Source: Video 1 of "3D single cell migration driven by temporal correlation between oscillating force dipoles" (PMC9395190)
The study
The authors place single fibroblasts in a soft, porous 3D matrix made beforehand by other fibroblasts (a cell-derived matrix; its makers were removed by lysis). They film the cells and the matrix together, and ask how cell activity, matrix displacement and cell movement are related.

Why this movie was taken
It is part of the basic description of the assay, with cell and matrix visible at once. An NIH3T3 mouse fibroblast transfected with mCherry-LifeAct (red, labels actin filaments; it can look orange where it overlaps the matrix colour) is in a matrix containing fluorescent fibronectin (yellow, the fibre network). No drug or laser treatment is mentioned. Single panel, two colours merged. The printed clock is in hh:mm and runs from 00:00 to 06:55; about 84 distinct frames, which fits roughly 5 min per frame (inferred from the clock). Some file frames are duplicates. Scale bar 20 µm.

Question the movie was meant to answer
How do the cell and the fibronectin fibres around it behave over time, and does the network change in any way, where and when?

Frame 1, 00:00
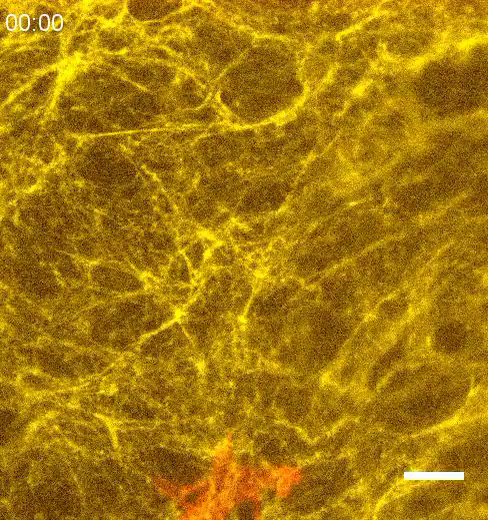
A single NIH3T3 fibroblast is beginning its passage through a fibronectin meshwork that other fibroblasts assembled before they were lysed. With the makers gone, any active force on the network should come from living cells such as this one. A fibroblast normally pushes out protrusions by actin polymerisation, grips fibronectin through integrins, and pulls with actomyosin. In a soft matrix that pull can move the cell, draw the fibres in, or both. LifeAct reports where actin filaments gather, but neither myosin nor adhesions are labelled, so force has to be read from fibre displacement.

The cell is only partly in the field, but it is already spread and multipolar. One actin-rich protrusion tapers to a point into the matrix ahead, a broader, blunt one extends to the side, and a thinner one points the opposite way, so no single front clearly dominates yet.

The network is uneven: thick bundles border rounded, fibronectin-poor spaces of about 20–30 µm, probably left by the maker cells, and finer fibres converge on dense nodes some 40 µm or more beyond the pointed tip. Those nodes are natural landmarks for local deformation. Taut-looking fibres may reflect tension left by the makers; one frame cannot show whether this cell is pulling.

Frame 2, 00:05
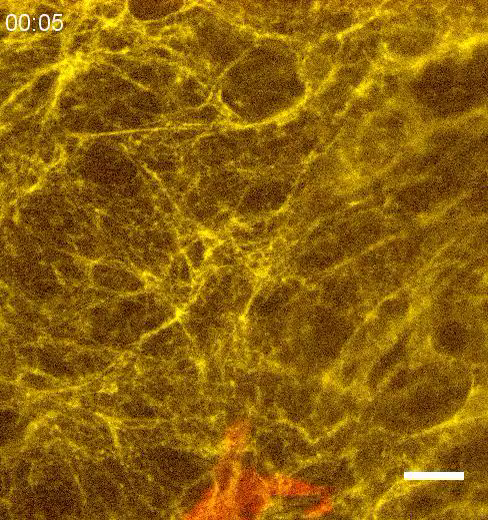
The fibroblast is extending faster than it is visibly deforming its surroundings. In 5 min the forward process gains about 5 µm and its needle-like tip becomes a broader, blunter actin-filled front. The side process reaches roughly 10 µm farther and now ends in two arms around a LifeAct-poor gap. About 1–2 µm/min is a plausible rate for protrusion driven by actin polymerisation, probably with branched assembly widening the tip. The thin opposite process is no longer visible; it has probably withdrawn, though it could have left the focal plane. The cell is therefore shifting its outgrowth toward two neighbouring arms, without yet settling on one front.

The fibronectin nodes ahead stay in place to within about 1 µm, with no clear movement toward the cell. The new protrusions may still be weakly attached, or may be pulling too gently to shift this network. Either way, their growth here does not require a visible inward pull on the fibres ahead.

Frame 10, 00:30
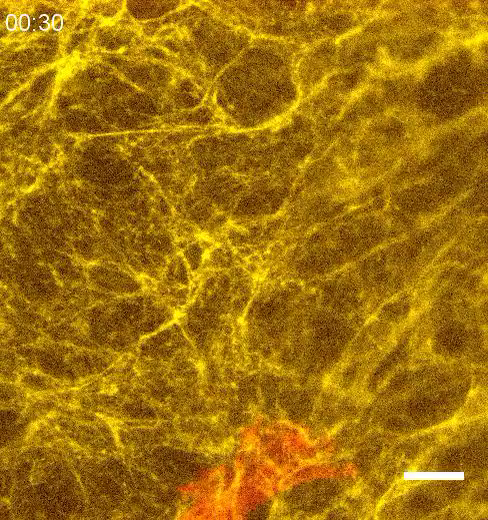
The fibroblast is still probing: its arms grow and collapse within minutes, then an actin-rich sheet fills the space between them. The forward process gains roughly another 9 µm by 00:10, loses nearly 20 µm by 00:15, regrows by about 15 µm as a thin forked process by 00:20, and loses nearly 20 µm again by 00:25. Meanwhile the side arm fans out, then narrows and lengthens, and a short process appears briefly prominent on the opposite flank. By 00:30 a broad LifeAct-positive sheet spans the two arms, its edge reaching a V-shaped fibronectin fibre. An isolated actin spot seen there earlier may have been part of the cell entering the focal plane, so the sheet could reflect some vertical movement as well as new polymerisation.

Such collapses suggest weak or short-lived adhesion, though the label cannot show this. The nodes ahead shift by only about 1 µm, with no growing pull toward the cell, so repeated extension and retraction here leaves little visible lasting deformation.

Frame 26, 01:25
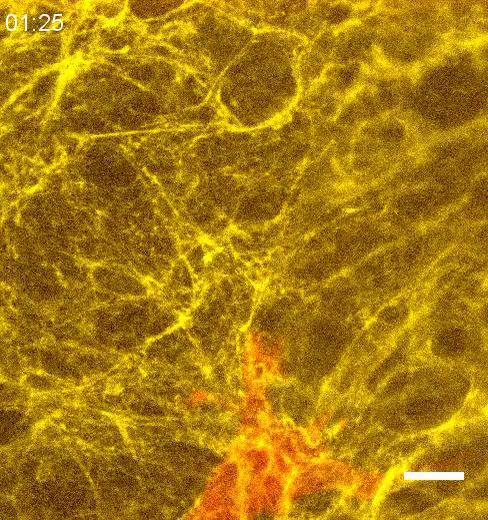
The fibroblast is still choosing between competing fronts, but it is now clearly pulling its surroundings inward. A forward process grows by 00:45 and is largely gone by 00:55, while another extends toward the diagonal bundles on the flank. Several coexist at 01:05, a forward one dominates at 01:10, and the flank one at 01:15. By 01:25 the flank process has mostly withdrawn and the forward one has advanced about 25 µm in 10 min, fast enough to suggest actin polymerisation along an open or fibre-guided path. A separate LifeAct spot beside it is probably part of an out-of-plane process.

Since 00:30 the fibres around the body have converged on it from opposite sides. A star-shaped fibre cluster more than 20 µm to one flank has moved about 3 µm toward the cell, bundles on the other flank about 2 µm the opposite way, and the strand hanging from the nodes about 3 µm back from ahead; roughly 2 µm of that last shift comes after 01:15. The ring-like fibres farther ahead have moved under 1 µm. Opposite movements cannot be sample drift, so this fits contraction of the matrix around the body by integrin-linked actomyosin, even while no front lasts. Whether the displacement lasts is still open.

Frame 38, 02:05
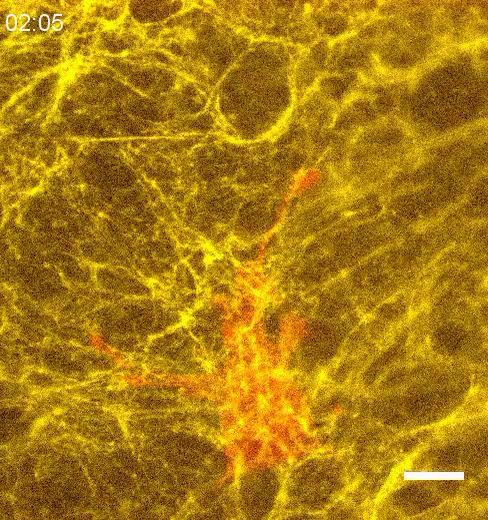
The fibroblast has turned probing into net migration. Its forward process collapses by 01:30 but regrows to the fibronectin nodes by 01:40. It passes them by 01:55, drops back about 13 µm by 02:00 while its base broadens, and then shoots out again. By 02:05 its tip is about 55 µm beyond its 01:25 position; the last 30 µm came within 5 min, fast for polymerisation, so part may have entered the focal plane. The thin, club-ended process follows a pre-existing fibre beyond the nodes, which suggests contact guidance. The rear, previously outside the field, has drawn in, probably through adhesion release and actomyosin contraction. The front is still not exclusive: a long side process appears after 02:00.

The network now yields at both ends of the cell. Ahead, the ring-like fibres have moved steadily about 4 µm toward the cell, and the nodes 2–3 µm. Beside and behind the body, a V-shaped fibre and the flank bundles have moved about 3–4 µm forward. Fibres far ahead to the side move under 1 µm. Front fibres coming back while rear fibres go forward argues against drift and fits contraction along the cell's length, transmitted through adhesions at each end. Whether the fibres recoil remains open.

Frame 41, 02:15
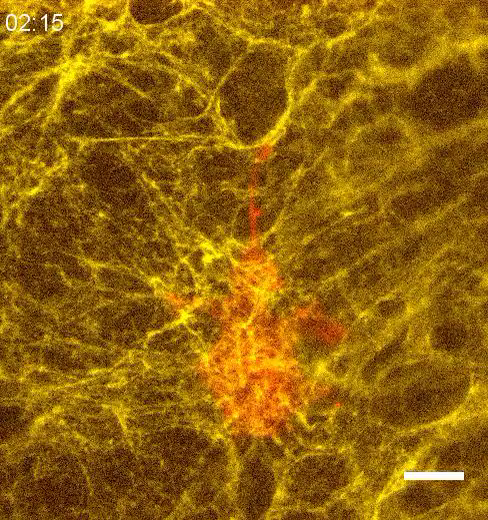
The fibroblast is consolidating its polarity: it sheds the long side process, draws in its rear, and replaces its leading process with one aimed at the ring-like fibres. The old process along the diagonal fibre changes little by 02:10 while a bulge forms beside its base. By 02:15 it is gone, and a thin process runs straight from that region to the ring. This gain of roughly 20 µm in 5 min is fast for actin polymerisation alone, so part of it may have entered the focal plane. Smaller flank protrusions persist.

The rear has advanced about 10–14 µm, probably by adhesion release and contraction. The ring's lower edge moves about 1.5 µm toward the cell and sharpens into a V, while fibres beside and behind the body move about 1.5–3 µm forward. The cell therefore keeps drawing matrix in from both ends, with fibres far to the side nearly still. Much of the ring's shift precedes visible contact, so force probably also travels through linking fibres. The nodes now beside the cell's front stay almost where they were, within about 1 µm, as expected if pulls from the two directions nearly balance there.

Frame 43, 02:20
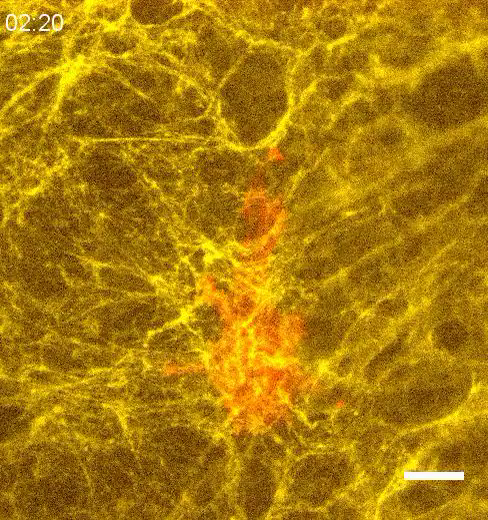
The fibroblast is now turning its slender forward process into a broad front, committing more of itself to the path toward the ring. Within 5 min the base of that process widens into a lobe about 15 µm across and over 20 µm long. LifeAct is stronger at the lobe's edges than in its centre, as expected if actin is concentrated at the cortex, and one edge lies along a pre-existing fibre, suggesting guidance. The upper body narrows behind it, so cytoplasm may be flowing forward along with new polymerisation. The tip is now a separate LifeAct spot beside the ring, probably joined to the lobe outside the focal plane.

The blunt flank process withdraws, but a thin one of about 12 µm appears on the opposite flank, so probing continues. The rear barely advances.

The ring's lower edge shifts by at most about 1 µm toward the cell, and the upper node stays put. The earlier displacement therefore holds, but the larger front has not yet brought a clear extra pull.

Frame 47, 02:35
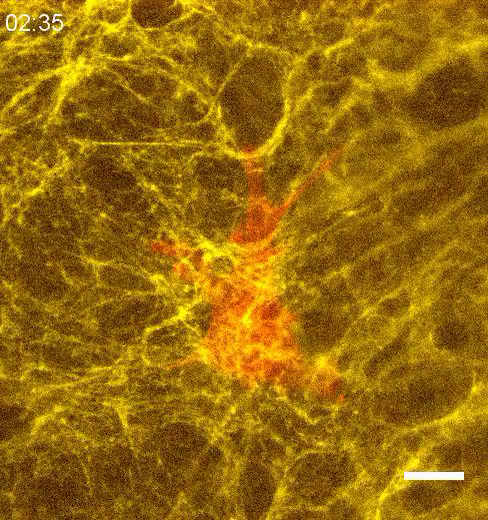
The fibroblast is moving its body forward while its leading lobe splits into two competing arms. By 02:25 one arm points to the ring and the other follows the diagonal fibre. Both are shorter at 02:30 and regrow by 02:35, the diagonal one by about 10 µm in 5 min. The rear gains about 11 µm, mostly in two steps (02:20–02:25 and 02:30–02:35), as expected if adhesions release intermittently under actomyosin contraction. Probing persists on the flanks: a patch beside the body comes and goes, and a blunt process extends beside the rear to where an isolated LifeAct spot lay, so that spot was probably its tip.

The ring's lower edge moves a further 2–3 µm toward the cell, carrying the attached end of the horizontal fibre, while its far side moves less. The ring is thus being stretched locally as well as drawn in. It does not recoil at 02:30 when the arm toward it looks shorter, so tension may be held through other linked fibres or out-of-plane contacts. Meanwhile fibres beside and behind the body move about 1–2 µm forward, so the matrix is still being shortened along the cell from both ends.

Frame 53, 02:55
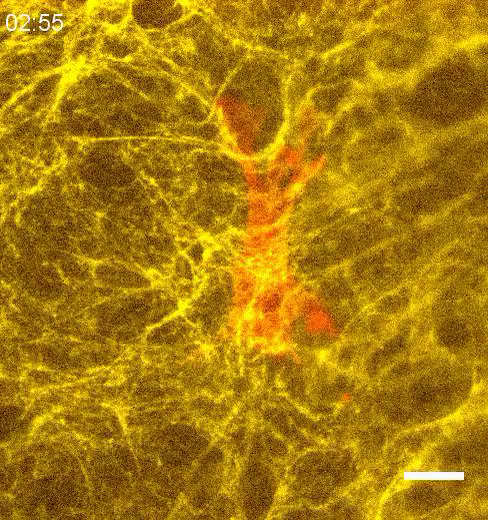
The fibroblast is pushing its front through the opening beyond the ring's edge while the rest of the cell becomes slimmer. The arm toward the ring broadens by 02:40, shows a small lobe inside by 02:45, and by 02:55 fans out about 15–20 µm past the edge, reaching the ring's far flank. Actin polymerisation probably drives this, with the cell narrowing where it passes over or under the edge fibre. The diagonal arm persists and forks, and a flank lobe comes and goes, so competition continues.

Behind, the body narrows by roughly a third and the rear gains about 12 µm, mostly after 02:40, as expected from adhesion release and contraction. A LifeAct spot stays where the blunt rear process ended, probably an anchored remnant or out-of-plane tether.

The ring's inward pull reaches its maximum, about 10 µm from its 00:00 position, at 02:45 and then levels off. The nodes the front has already passed do the opposite: they move about 2–3 µm forward and are back near their 00:00 positions by 02:55. The horizontal fibre's middle also eases forward by about 2 µm, which bows it. The zone being pulled back has thus shifted ahead with the cell, and fibres beside the body now relax or are carried forward with it.

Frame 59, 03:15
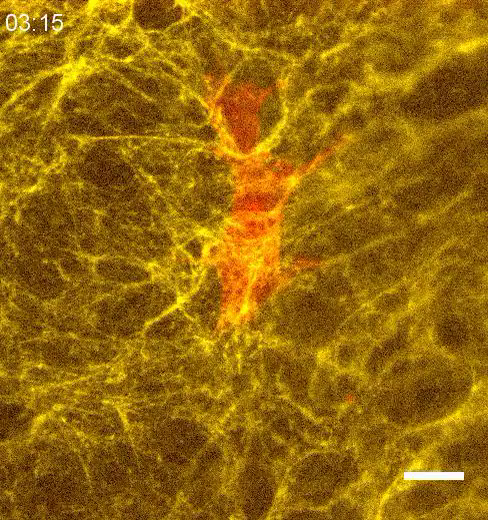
The fibroblast is widening its front inside the ring while its rear follows. Protrusions spread along the ring's near flank, then the front splits into two arms by 03:10, and by 03:15 an actin-rich sheet fills the gap between them. This fits branched polymerisation between fibre-guided tips, and the sheet's edge gains about 5 µm. The diagonal arm still shortens and regrows.

The rear gains about 8 µm and tapers. The blunt flank lobe is gone by 03:00; a process of about 15 µm pokes backward at 03:05 but vanishes by 03:15, so no lasting reversal follows. The LifeAct spot behind stays put, now over 40 µm from the rear, favouring a shed remnant over a tether.

The ring's lower edge moves sideways by about 2 µm but neither recoils nor is drawn further in. Fibres along the body and rear shift forward by roughly 2–3 µm, against about 1 µm or less far away, suggesting the advancing cell drags them through adhesions, though their overlap with the cell makes tracking uncertain.

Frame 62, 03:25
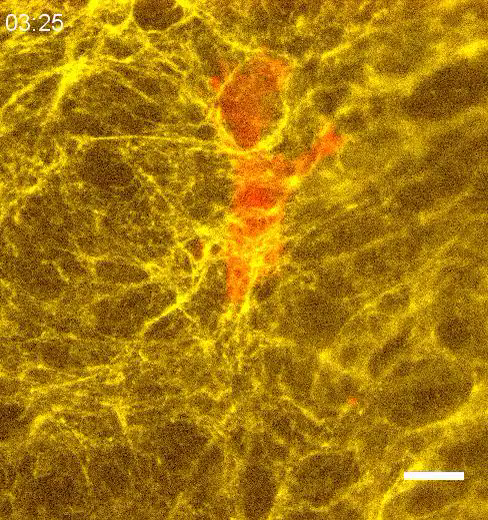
The fibroblast now separates front advance from rear release. By 03:20 the front has pushed an arm along the ring's outer flank toward its far side while the rear stays put. Over the next 5 min an actin-rich sheet fills most of the ring, about 10 µm ahead of its 03:15 edge, and the rear jumps forward by roughly 10 µm, tapering as it comes. That sequence fits polymerisation and new grip at the front, then sudden release of rear adhesions under contraction.

The flank process near the rear is gone by 03:20. The diagonal arm shortens into a club, then regrows thicker, so a second front remains.

The network behind responds to the release. The star-shaped fibre cluster off the rear, which had been drawn steadily toward the cell and was still edging that way at 03:20, reverses and moves back about 1 µm by 03:25. This is recoil of fibres that the rear had been holding under tension. In synthetic fibre matrices, NIH3T3 cells likewise jump forward as rear adhesions fail and stretched fibres recoil (PMC6414652). At the front, the ring's lower edge holds until 03:20, then moves about 1 µm forward and rounds from a V toward a U, perhaps the start of its own recovery. Fibres converging on the rear stay in place or follow it slightly.

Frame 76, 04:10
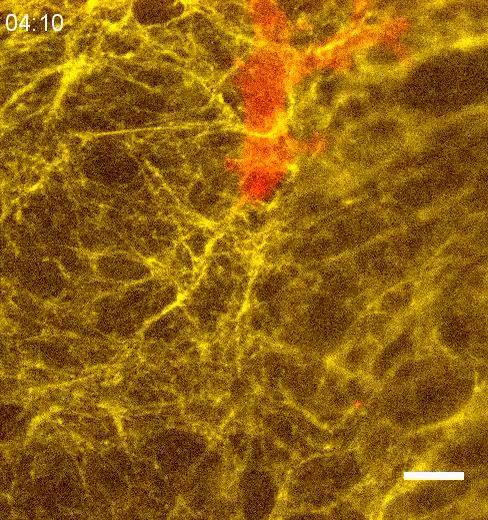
The fibroblast commits to the path beyond the ring and then releases its tail. Small protrusions fan from the front by 03:40. By 04:10 one arm has left the field and another has grown along a fibre bundle, while the arm on the opposite flank, seen at 03:55–04:05, has withdrawn. The old diagonal arm shrinks to a stub, so competition now lies between arms beyond the ring.

The rear gains over 30 µm, mostly from 03:45 to 04:05, after a thin backward process and a flank lobe collapse. This fits adhesion release under contraction. The most LifeAct-rich part of the body advances only a few µm, so the cell shortens onto it.

The network unloads behind and shifts forward around the cell. Fibres off the old rear keep springing back, by about 2 µm and mostly before 03:35, then stay put; flank bundles ease 2–3 µm outward. The ring's lower edge moves steadily forward by about 7 µm, tilting the horizontal fibre, and comes back to within about 1 µm of its 00:00 position. The fibronectin patch near the diagonal arm follows by about 4–5 µm. Because the ring is returning to where it began, elastic recovery explains much of this, but fibres on both sides also lean toward the advancing front, so the cell is probably towing the network too.

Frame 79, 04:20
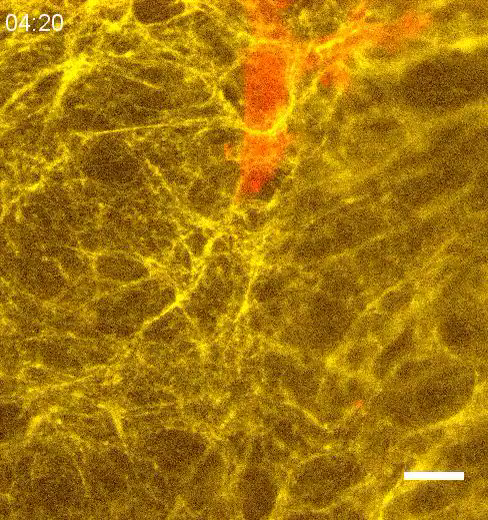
The fibroblast is investing in its front beyond the ring, while the rear, after its large release, barely moves. The stub of the old diagonal arm is gone by 04:15, ending that branch as a rival. The arm along the fibre bundle changes little at first, then gains about 7 µm by 04:20, and a separate actin-rich lobe appears below it, perhaps a side branch partly out of focus. A process on the opposite flank appears at 04:15 and is gone 5 min later, so probing continues.

The rear gains only about 2–3 µm, tapering toward the converging fibres; remaining adhesions probably hold its thin tail. One side draws in, uncovering a fibronectin-poor crescent.

The ring's lower edge moves forward by under 1 µm, while the patch at the old arm's base shifts about 2 µm and becomes less compact, possibly easing as that arm lets go. Fibres behind the rear neither spring back nor advance clearly, suggesting tension or lasting rearrangement. LifeAct intensity is hard to compare here because the matrix signal is brighter overall.

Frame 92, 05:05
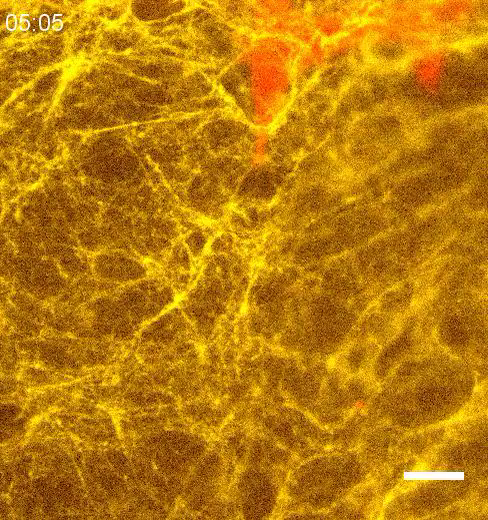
The fibroblast is thinning its tail and shifting its activity to the front beyond the ring. The rear gains about 10 µm, mostly between 04:30 and 04:40, then slows as the tail behind the ring edge narrows from about 15 µm to 4 µm. This fits contraction and cytoplasm flowing forward while a few adhesions still hold the tip, although part of the thinning could be the tail leaving the focal plane.

At the front, the lobe below the arm is gone by 04:30. The arm fluctuates, and short processes dip into the fibronectin-poor space beyond the bundle at 04:30–04:35 and again at 04:45, each lost within about 5 min. By 05:05 LifeAct extends farther along the bundle and a new lobe about 10 µm wide enters the same space. A thin process on the opposite flank, clear at 04:55, has mostly withdrawn.

The ring's edge moves forward about 2 µm, which takes it to or slightly past its 00:00 position, and sharpens again into a V around the narrowing tail. The horizontal fibre moves the same way, while fibres well behind shift by under 1 µm. The earlier inward stretch has therefore been recovered, and the continuing forward movement near the front suggests that the cell is now pulling these fibres after it.

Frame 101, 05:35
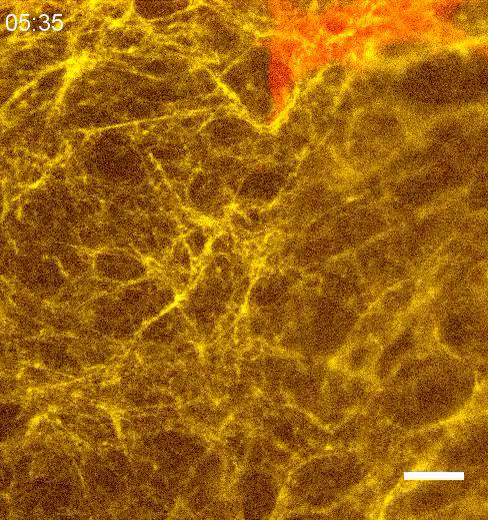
The fibroblast finally pulls its tail through the ring's edge and shifts its mass onto the path along the fibre bundle. The tail persists to 05:25 as a thread 2–3 µm wide ending in a small knob, while the body ahead narrows. By 05:30 the tail has gone, putting the rear about 15 µm ahead, at the edge. This delay then snap suggests a few lasting adhesions failing under contraction, with perhaps a trace of LifeAct left at the old tip. The body inside the ring narrows to about half and hugs one flank, while LifeAct fills in along the bundle. The lobe in the fibronectin-poor space vanishes by 05:10, returns at 05:20 and is gone by 05:25, and smaller ones show at 05:30, so probing continues.

Fibres behind the tail move by only about 0.1 µm as it lets go, so the tail carried little load and the fibres there had probably been unloaded before. Nearer the front the network is still moving: the horizontal fibre and fibres as much as 50 µm to the side shift about 1–1.5 µm toward the departing cell. Stillness behind rules out drift, so the cell is still pulling on connected fibres. The isolated LifeAct spot disappears before the tail releases, fitting a remnant better than a tether.

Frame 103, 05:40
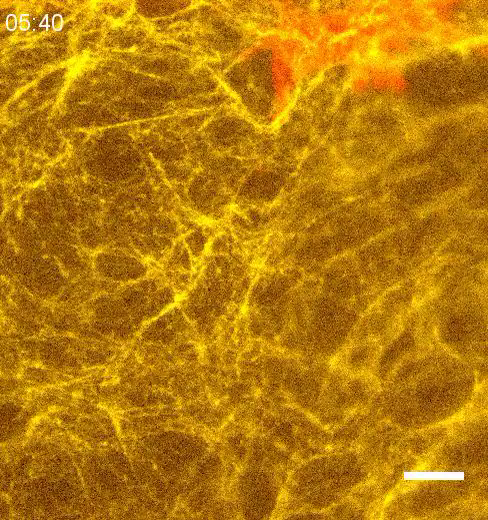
With its tail gone, the fibroblast briefly stops advancing its rear and sends out protrusions on both flanks. A blunt, LifeAct-rich lobe about 18 µm wide now projects some 8 µm beyond the fibre bundle, stopping at the border of the fibronectin-poor space, near where earlier lobes came and went. That rate is within reach of actin polymerisation, although part of the lobe may have moved into focus from above or below the bundle. On the opposite flank a thin process of roughly 12 µm lies along a pre-existing fibre, consistent with contact guidance. Loss of the tail may have freed membrane and actin for this renewed probing, but the timing alone cannot show that.

The pointed rear remains at the ring's edge while the part just ahead thins slightly, so some grip there probably persists. The V-shaped edge and the fibres behind stay within about 1 µm: neither new protrusion produces a visible pull yet, and the network still shows no recoil after the tail's release.

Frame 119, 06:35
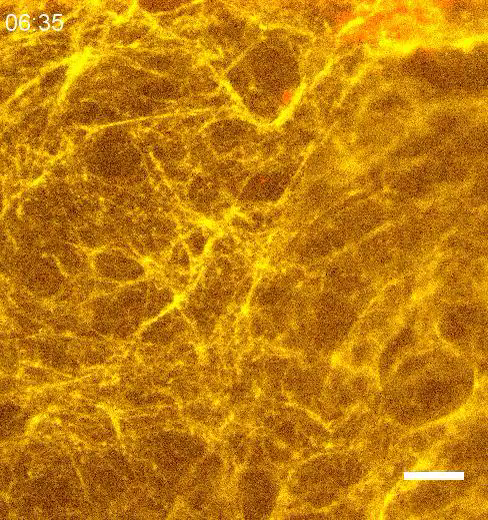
The fibroblast leaves the ring, bringing its rear forward by roughly 35 µm in steps. The rear slips slowly to 05:55, pulls off the edge by 06:05, pauses, then advances most between 06:25 and 06:35. This stop-and-go movement again fits contraction against adhesions that fail intermittently. LifeAct becomes confined to the bundle as the body leaves the field, so the front can no longer be followed.

Side probing continues during this departure. The thin opposite process is gone by 05:50. On the bundle side, the broad lobe gives way to a narrower protrusion farther ahead, fades by 06:05, returns by 06:10, about 15 µm wide at 06:15, and is lost by 06:25.

A faint LifeAct spot persists at the old tail tip, supporting a shed remnant. Another, about 4 µm across, appears beside the ring at 06:35; it could be shed material or a process entering focus.

The vacated ring keeps its V shape and its lower edge moves by only about 1 µm, while fibres far behind stay put. On the side where the cell is leaving, however, the network is still being drawn after it: fibres on the ring's near flank and the matrix below the bundle move about 3 µm toward the cell, and fibres at the border of the fibronectin-poor space about 5–6 µm. Local pulling thus continues, and the ring's V may be held partly by fibres under this tension.

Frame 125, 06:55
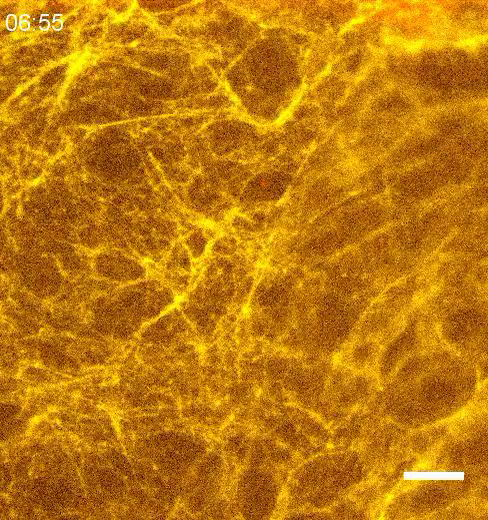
The fibroblast is leaving along the fibre bundle, and the network it crossed barely changes. LifeAct withdraws by roughly another 10 µm along the bundle, mostly after 06:45, fitting one more slow rear release under contraction, although the dimming edge could also be the cell moving out of focus. The LifeAct spot beside the ring brightens at 06:40 and is gone by 06:50, so it was probably a brief process or drifting fragment, not an anchored remnant. The one at the old tail tip stays put.

The ring's V-shaped edge, the horizontal fibre and the nodes behind move by no more than about 0.5 µm, with no late spring-back. Fibres beside the bundle, which had been drawn toward the cell, mostly hold their shifted positions, and some along the bundle ease by 1–2 µm. The ring's lower edge lies within about 3 µm of its 00:00 position, displaced in the direction the cell left, so the earlier inward stretch has been recovered. The fibres near the exit are probably still loaded by the cell outside the field, so whether they too would recover cannot be seen.

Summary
The fibroblast moves by extending actin-rich protrusions, gripping fibronectin, pulling, and releasing its rear. Until about 01:25 it mainly probes: arms in several directions grow and collapse within minutes. By 02:05 its forward process passes the fibronectin nodes and follows a fibre while the rear draws in. From 02:15 to 03:25 one front takes over, crosses the ring-like fibres and spreads inside; the rival diagonal arm persists until about 04:15. The body then shortens, and the rear follows in steps: over 100 µm between 02:05 and 05:05, or roughly 0.6 µm/min on average. The thin tail leaves the ring's edge by 05:30, and the cell departs along a bundle by 06:55.

The network contracts toward the cell from both ends, and this zone travels with it: fibres ahead are drawn back, fibres behind are drawn forward, and each region relaxes as the cell passes or lets go. Adhesion, actomyosin pulling and rear detachment are inferred from known fibroblast biology, since only actin and fibronectin are labelled. Competing protrusions never disappear completely, so direction is a matter of which one lasts.

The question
Largely answered. The cell probes, polarises and migrates, and the network changes in a definite order. From 00:30 to 01:25 fibres around the still-probing cell converge on it by about 2–3 µm. From 01:25 to 02:35 fibres ahead come back while those beside and behind go forward. The nodes peak at about 4–7 µm near 02:05 and are back by 02:55; the ring's lower edge peaks at about 10 µm at 02:45 and is back near its start by 04:10. When the rear jumps at 03:25, fibres off the rear reverse and spring back 2–3 µm within about 10 min. After 05:05 fibres near the exit still move about 2–7 µm toward the departing cell while fibres far behind stay within about 0.2 µm, so this is local pulling and not drift.

Recovery is therefore mostly elastic, in line with the study's optical-tweezer movie, where the matrix is displaced by about 0.5 µm and returns. The nodes on the path nevertheless end about 3–5 µm forward of 00:00. This could be towing, release of a pull already present at 00:00, a small lasting change, or partly early drift; these cannot be separated. Forces were not measured, and no cell-free control is shown.

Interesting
1. Rear release and matrix recoil coincide: at 03:20 the front extends while the rear waits, then by 03:25 the rear jumps and the fibres behind reverse. Similar matrix recoil with sudden forward movement is reported for NIH3T3 cells in synthetic fibres (PMC6414652). Alternating pulls at the two ends could drive net movement. I am fairly sure of this one event, not of its regularity. Matrix-displacement maps at both ends, timed against rear adhesions, would test it, as would myosin inhibition.

2. The ring's lower edge returns close to its original position but stays V-shaped, whereas it was rounder at 00:00. Some links may be rearranged, or the departing cell may still load one flank; the continuing movement of that flank toward the cell favours the second in part. The shape change is clear, its cause uncertain. Lysing the cell afterwards and tracking recoil would separate these.

3. A LifeAct spot remains in the vacated path at 06:55, near the former tail. It could be a shed fragment left at strong adhesions; in other cells, integrin α5β1 on fibronectin holds migrasomes in place behind the cell (PMC5674152). I have low confidence, since no membrane or adhesion marker is present; membrane and integrin labels with z-stacks would test it.

